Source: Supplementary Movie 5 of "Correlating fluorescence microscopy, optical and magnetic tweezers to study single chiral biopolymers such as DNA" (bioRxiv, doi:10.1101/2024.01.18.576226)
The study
The authors build an instrument combining optical tweezers, magnetic tweezers and fluorescence microscopy, to stretch and twist single DNA molecules held between two beads while imaging them. The work is in vitro, with no cells; the main DNA construct is about 15 kbp, made from a lambda DNA fragment.

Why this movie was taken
It shows the situation before a tether is made. A 5 µm anchor bead (larger, labelled) carrying DNA is fixed to the coverslip; a 3 µm magnetic bead (smaller, labelled "Optically trapped bead") is held nearby by a near-infrared laser. DNA is stained with SYBR Gold, an intercalating dye excited at 488 nm; the beads themselves can also show some fluorescence. Single greyscale panel. The printed clock runs from 0.00 to 0.36 s; fluorescence exposures were 40 ms. The file repeats frames (about 10 distinct). Scale bar 2 µm. The exact illumination mode and DNA construct are not stated for this clip.

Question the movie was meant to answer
Can DNA be seen on the anchor bead before tethering, and if so where is it, how does it look, and does it change over time?

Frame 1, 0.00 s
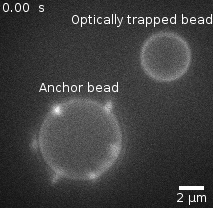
The system is purified DNA grafted by its end to a coverslip-bound anchor bead, beside a magnetic bead held in a laser trap. Once the free end of a molecule binds the magnetic bead, moving the trap stretches the DNA and rotating the bead with magnets can twist it, provided the attachments stop the ends from swivelling. This clip probes the step before that: where the DNA sits, and how it moves without a tether.

SYBR Gold brightens strongly when it intercalates, so the roughly six uneven patches around the anchor bead are probably stained DNA. Some are compact and others fuzzy, reaching up to about a micrometre into the solution. If the construct is the 15 kbp one, its contour is about 5 µm, but thermal bending should coil a free molecule to under a micrometre, which fits these tufts. Each could hold one molecule or several, and aggregated DNA or dye could look similar. The continuous rim on both beads is less specific, since the beads themselves can fluoresce; the trapped bead has only this smooth rim.

No filament spans the gap of about 4 µm, consistent with an untethered state. Whether the tufts fluctuate cannot be judged yet, and a 40 ms exposure would blur faster coil motions.

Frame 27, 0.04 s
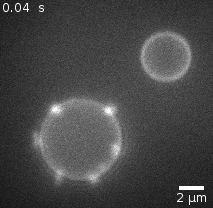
The DNA is changing shape from one exposure to the next while the anchor bead stays put, as expected for chains grafted at one end and bent by thermal motion. The tuft nearest the trapped bead goes from a faint upright smear to a compact, brighter spot. The left DNA, which lay about half a micrometre off the rim, draws in toward it and shifts along it, the lower-right one spreads slightly outward, and the lower-left tail hardly changes its reach. Because the sites change in different directions, thermal fluctuation explains them better than a common flow or a shift of the anchor bead, and rigid aggregates become less likely for the tufts that move.

A tethered coil of about 15 kbp should rearrange within roughly tens of milliseconds, so each exposure probably averages several shapes. Background and both beads brightened by up to about a fifth, so much of the general gain is not extra bound dye. The right tuft rose far more, by over half above its surroundings, so its DNA probably gathered up or moved into focus.

The upper-left spot barely changes, and could be a denser DNA cluster. No DNA reaches the trapped bead.

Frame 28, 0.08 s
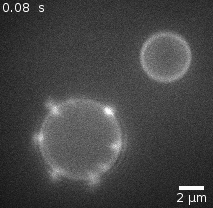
The DNA grafted at the anchor bead's upper left has swung out into solution. The spot I suggested might be a denser cluster is now dimmer and drawn into a streak pointing away from the bead, reaching roughly a micrometre by the scale bar (nearer 0.8 µm if scaled to the nominal bead sizes). Its base stays put, so a flexible, end-attached chain fits better than a compact aggregate. Spreading the same dye-stained DNA over more area, or partly out of focus, would dim it without any loss of dye.

Meanwhile the left tuft gathers into a compact spot against the rim, the lower-right one becomes more diffuse outward, and the one nearest the trapped bead stays compact. Between the right and lower-right tufts a weaker patch now stands out just inside the bead's outline, probably a seventh DNA site lying above or below the equator. These uncoordinated changes within one 40 ms step again favour independent thermal bending over flow. Stretching out costs a chain entropy, so the upper-left DNA should probably recoil soon.

The trapped bead keeps its smooth rim, and no DNA bridges the gap.

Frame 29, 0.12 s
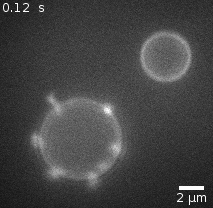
The upper-left DNA has not recoiled as I expected. It is now a narrower, more distinct strand about 1.4 µm long by the scale bar (nearer 1.1 µm by nominal bead size), still rooted at about the same place on the anchor bead. One 15 kbp chain could reach this far, at roughly twice its typical end-to-end distance, but staying out over two exposures is slow for such a coil. It may be a longer molecule or several chains together, or the strand may simply lie more fully in focus now.

Elsewhere the DNA keeps rearranging: the left tuft loosens from its compact spot and part of it moves off the rim, the lower-left tuft spreads along the surface, and the lower-right one narrows while still pointing outward. With no shared direction, thermal motion still explains this better than flow.

The tuft nearest the trapped bead stays compact, perhaps held by extra surface contacts, and no DNA visibly spans the gap.

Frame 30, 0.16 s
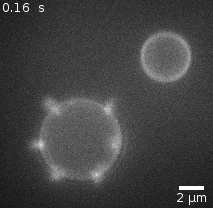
The DNA nearest the trapped bead has opened out, so my suggestion that extra surface contacts held it compact now looks weaker. Its bright spot dims and a faint, fuzzy extension reaches outward from the same root. The left tuft shows a similar pattern, with a bright base on the rim and a dim tail pointing into solution. That is what an end-grafted chain should give: segments near the attachment can move little, while the free end explores more space and blurs within one exposure. The left base has nevertheless moved about a third of a micrometre along the rim, so the brightest point marks coiled DNA near the graft and not the graft itself.

The upper-left strand is broader and dimmer, but still reaches about 1.3 µm out, nearly as far as before. It has probably swung sideways during the exposure, or lies partly out of focus, and has not clearly recoiled. The right tuft spreads along the rim. The lower-right one gathers closer to the bead and shifts toward its weak neighbour, which no longer stands apart. The sites still fluctuate independently. The trapped bead gains no DNA patch, and no visible strand bridges the gap.

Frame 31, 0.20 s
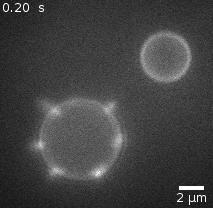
The upper-left DNA has split into a bright base at the anchor bead and a dim tail, so most of its dye-stained length now probably lies near the root while a smaller part stays out in solution. The tail has swung further left and still reaches about 1.5 µm by the scale bar (nearer 1.2 µm by nominal bead size), so the expected recoil has not yet come. An outward reach lasting four exposures makes a longer molecule, or several chains sharing a site, more likely than one 15 kbp coil, though successive fluctuations of a single chain are not excluded.

The lower-left and lower-right tufts draw in and lengthen along the rim, the latter becoming the brightest, as if their chains had folded back beside the surface or come into focus. The DNA nearest the trapped bead does the opposite, with its base dimming as a clearer extension points outward. It remains far short of that bead, so no tether is visible.

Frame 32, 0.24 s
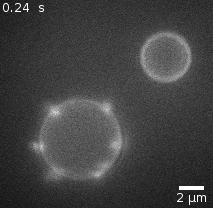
The upper-left DNA has now pulled in, giving the recoil I had expected: its long dim tail is gone, leaving a bright spot at the same root with a faint haze around it. Recoil within about one 40 ms step suits a 15 kbp coil, so the case for a longer molecule or several chains weakens, although the tail may instead have tilted out of focus.

The DNA nearest the trapped bead also draws back toward its root, leaving the gap unbridged. The left tuft does the reverse: its dim tail becomes a second bright spot about half a micrometre beyond the base. Its DNA probably gathered farther out, as a coiled free segment or a neighbouring chain.

The lower-left DNA dims and spreads outward. The lower-right DNA loses its bright peak and lies as a band with two weak maxima nearly a micrometre apart along the rim; one is where the weak patch stood earlier, so the band probably holds two neighbouring sites. The right tuft shifts inside the bead's outline, probably lying above or below its equator. Simultaneous retraction and extension still favour independent thermal motion.

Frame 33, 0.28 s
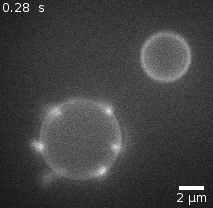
The lower-left DNA is now the one reaching into solution. Its diffuse patch has become a dim tail about 1.6 µm long by the scale bar (nearer 1.3 µm by nominal bead size), still joined to the anchor bead near the same place. Its dimness suggests stained DNA spread over a longer path and blurred by motion during the exposure. This second site making a long excursion suggests that such reaches are ordinary fluctuations here, though longer or multiple chains remain possible.

Elsewhere the DNA mostly gathers in. The left tuft's two spots merge into one just outside the rim, which suits a free segment folding back toward its root better than a fixed neighbouring chain. The lower-right DNA condenses from a band into a bright spot lying between the band's two maxima, so one chain has leaned toward its neighbour or the two now overlap. The right tuft and the one facing the trapped bead also tighten. Some of this brightening could be DNA entering focus.

The upper-left DNA stays drawn in, supporting a real recoil. No tether is visible.

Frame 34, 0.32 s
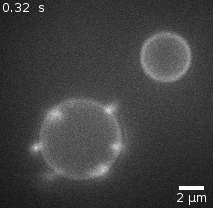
The left DNA has swung back out from the anchor bead. Its brightest part now sits about a quarter of a micrometre farther into solution, joined to the rim by a dimmer neck. Most of its dye-stained length is probably coiled at the free end, with a short stretch leading to the root. Having moved out, in and out again over three exposures, it looks more like one flexible free segment than a fixed neighbouring chain.

The lower-left tail becomes fuzzier but stays out, reaching about 1.4 µm, nearly as far as before, with no clear gain at its root. Its chain is therefore probably swinging or tilting partly out of focus during the exposure, and has not recoiled; general bleaching is less likely, because other sites stay bright.

The DNA facing the trapped bead opens outward again, and the lower-right DNA spreads back along the rim. The upper-left DNA broadens along the rim and dims, shifting slightly inside the bead's outline. The sites still move independently, and no visible DNA reaches the trapped bead.

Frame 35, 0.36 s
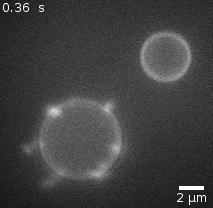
The left DNA has swung farther from the anchor bead: its densest part now sits about 1.2 µm out by the scale bar (nearer 0.9 µm by nominal bead size), joined to the rim by a faint neck. Its peak is less than half as bright, yet the site's total fluorescence falls by only about a tenth, so its stained DNA has mainly spread out or moved during the exposure and little has left focus. The lower-left DNA forms a clearer tail again, reaching about 1.8 µm (nearer 1.4 µm), its third exposure far out.

The upper-left DNA does the opposite, condensing into the brightest spot, which argues against bleaching as the cause of the dimming elsewhere. The lower-right DNA shifts its peak along the rim, and the DNA facing the trapped bead dims but still points outward.

Over 0.36 s, DNA was visible at six prominent sites and probably a weaker seventh, reshaping independently, as end-grafted flexible chains should. The upper-left and lower-left bases and the one facing the trapped bead stayed nearly fixed, while the other bright bases wandered by up to about a micrometre along the rim. Chain number per site remains unresolved, and no visible tether formed.

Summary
This purified system has DNA grafted to a coverslip-fixed anchor bead, near a magnetic bead in a laser trap. Once a molecule binds both beads, it can be stretched and, with swivel-resistant attachments, twisted. Here the DNA had no visible tether, so thermal motion could bend it freely. SYBR Gold, bright when intercalated (PMC8136779), probably marks it at six prominent sites around the anchor bead and a weaker seventh between the right and lower-right ones.

From 0.00 to 0.36 s the DNA reshaped between exposures while the anchor bead stayed still. The upper-left and lower-left bases and the one facing the trapped bead stayed nearly fixed; the left, right and lower-right bright bases wandered 0.7 to 1 µm along the rim. The upper-left DNA went from compact (0.00 s) to a streak (0.08 s) and a long tail (0.12 to 0.20 s), pulled in by 0.24 s and was compact at 0.36 s. The lower-left DNA reached out at 0.28 s and stayed out to 0.36 s, when the left DNA also swung outward. The sites' average displacement per exposure was about 0.09 µm, no more than independent motion would leave, so thermal fluctuation is favoured over flow. No visible DNA joined the beads.

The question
Largely yes: DNA is visible on the anchor bead before tethering, as compact spots, fuzzy tufts or tails around the in-focus rim. Tails reach about 1.8 µm by the scale bar (1.4 µm by nominal bead size). Its shape clearly changes: compare the upper-left site at 0.00, 0.08, 0.20 and 0.36 s, or the lower-left at 0.20 and 0.36 s. The trapped bead keeps only a smooth rim, which could be bead fluorescence. The same study's Supplementary Movie 9 supports the identification: a broken tether retracts to the anchor bead and becomes a bright, shape-changing spot much like these.

The movie answers only partly which molecules these are. The authors describe them as single molecules, but chains per site cannot be counted here, no DNA-free or nuclease-treated bead is shown in this clip, and 40 ms exposures blur faster motion.

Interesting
First, repeated long tails at several sites exceed the roughly 0.7 µm typical end-to-end distance of an unstained 15 kbp coil. Dye could explain part of this: SYBR Gold near 10 µM lengthened DNA about 1.7-fold and stiffened it about 1.55-fold (PMC8136779), which would raise that distance to about 1.1 µm. Rare excursions favoured by the nearby surface, longer DNA or several chains remain possible. Confidence is low, because the dye load is unknown and the scale bar makes both beads about 20 to 35% larger than nominal, depending on the edge used. Calibrating the scale and comparing DNA lengths and dye doses would test this.

Second, DNA often shows a bright root and dim tail (0.20 s), but the left DNA is densest off the rim at 0.00 s and again, about 1.2 µm out, at 0.36 s. The left site's total fluorescence fell only about a tenth in that last step, so coiled mass probably moved with the chain and little left focus. Confidence is moderate; shorter exposures and 3D imaging would help.

Third, six or seven sites in one focal plane suggest perhaps a few dozen over the whole bead. At the lower right, two sites less than a micrometre apart seem to merge and separate, so one approach of the trapped bead could catch two molecules. Confidence is low, since focal depth is unknown. Optical sections, DNA dilution and stepwise bleaching of sparse, covalently labelled DNA could count sites and chains.

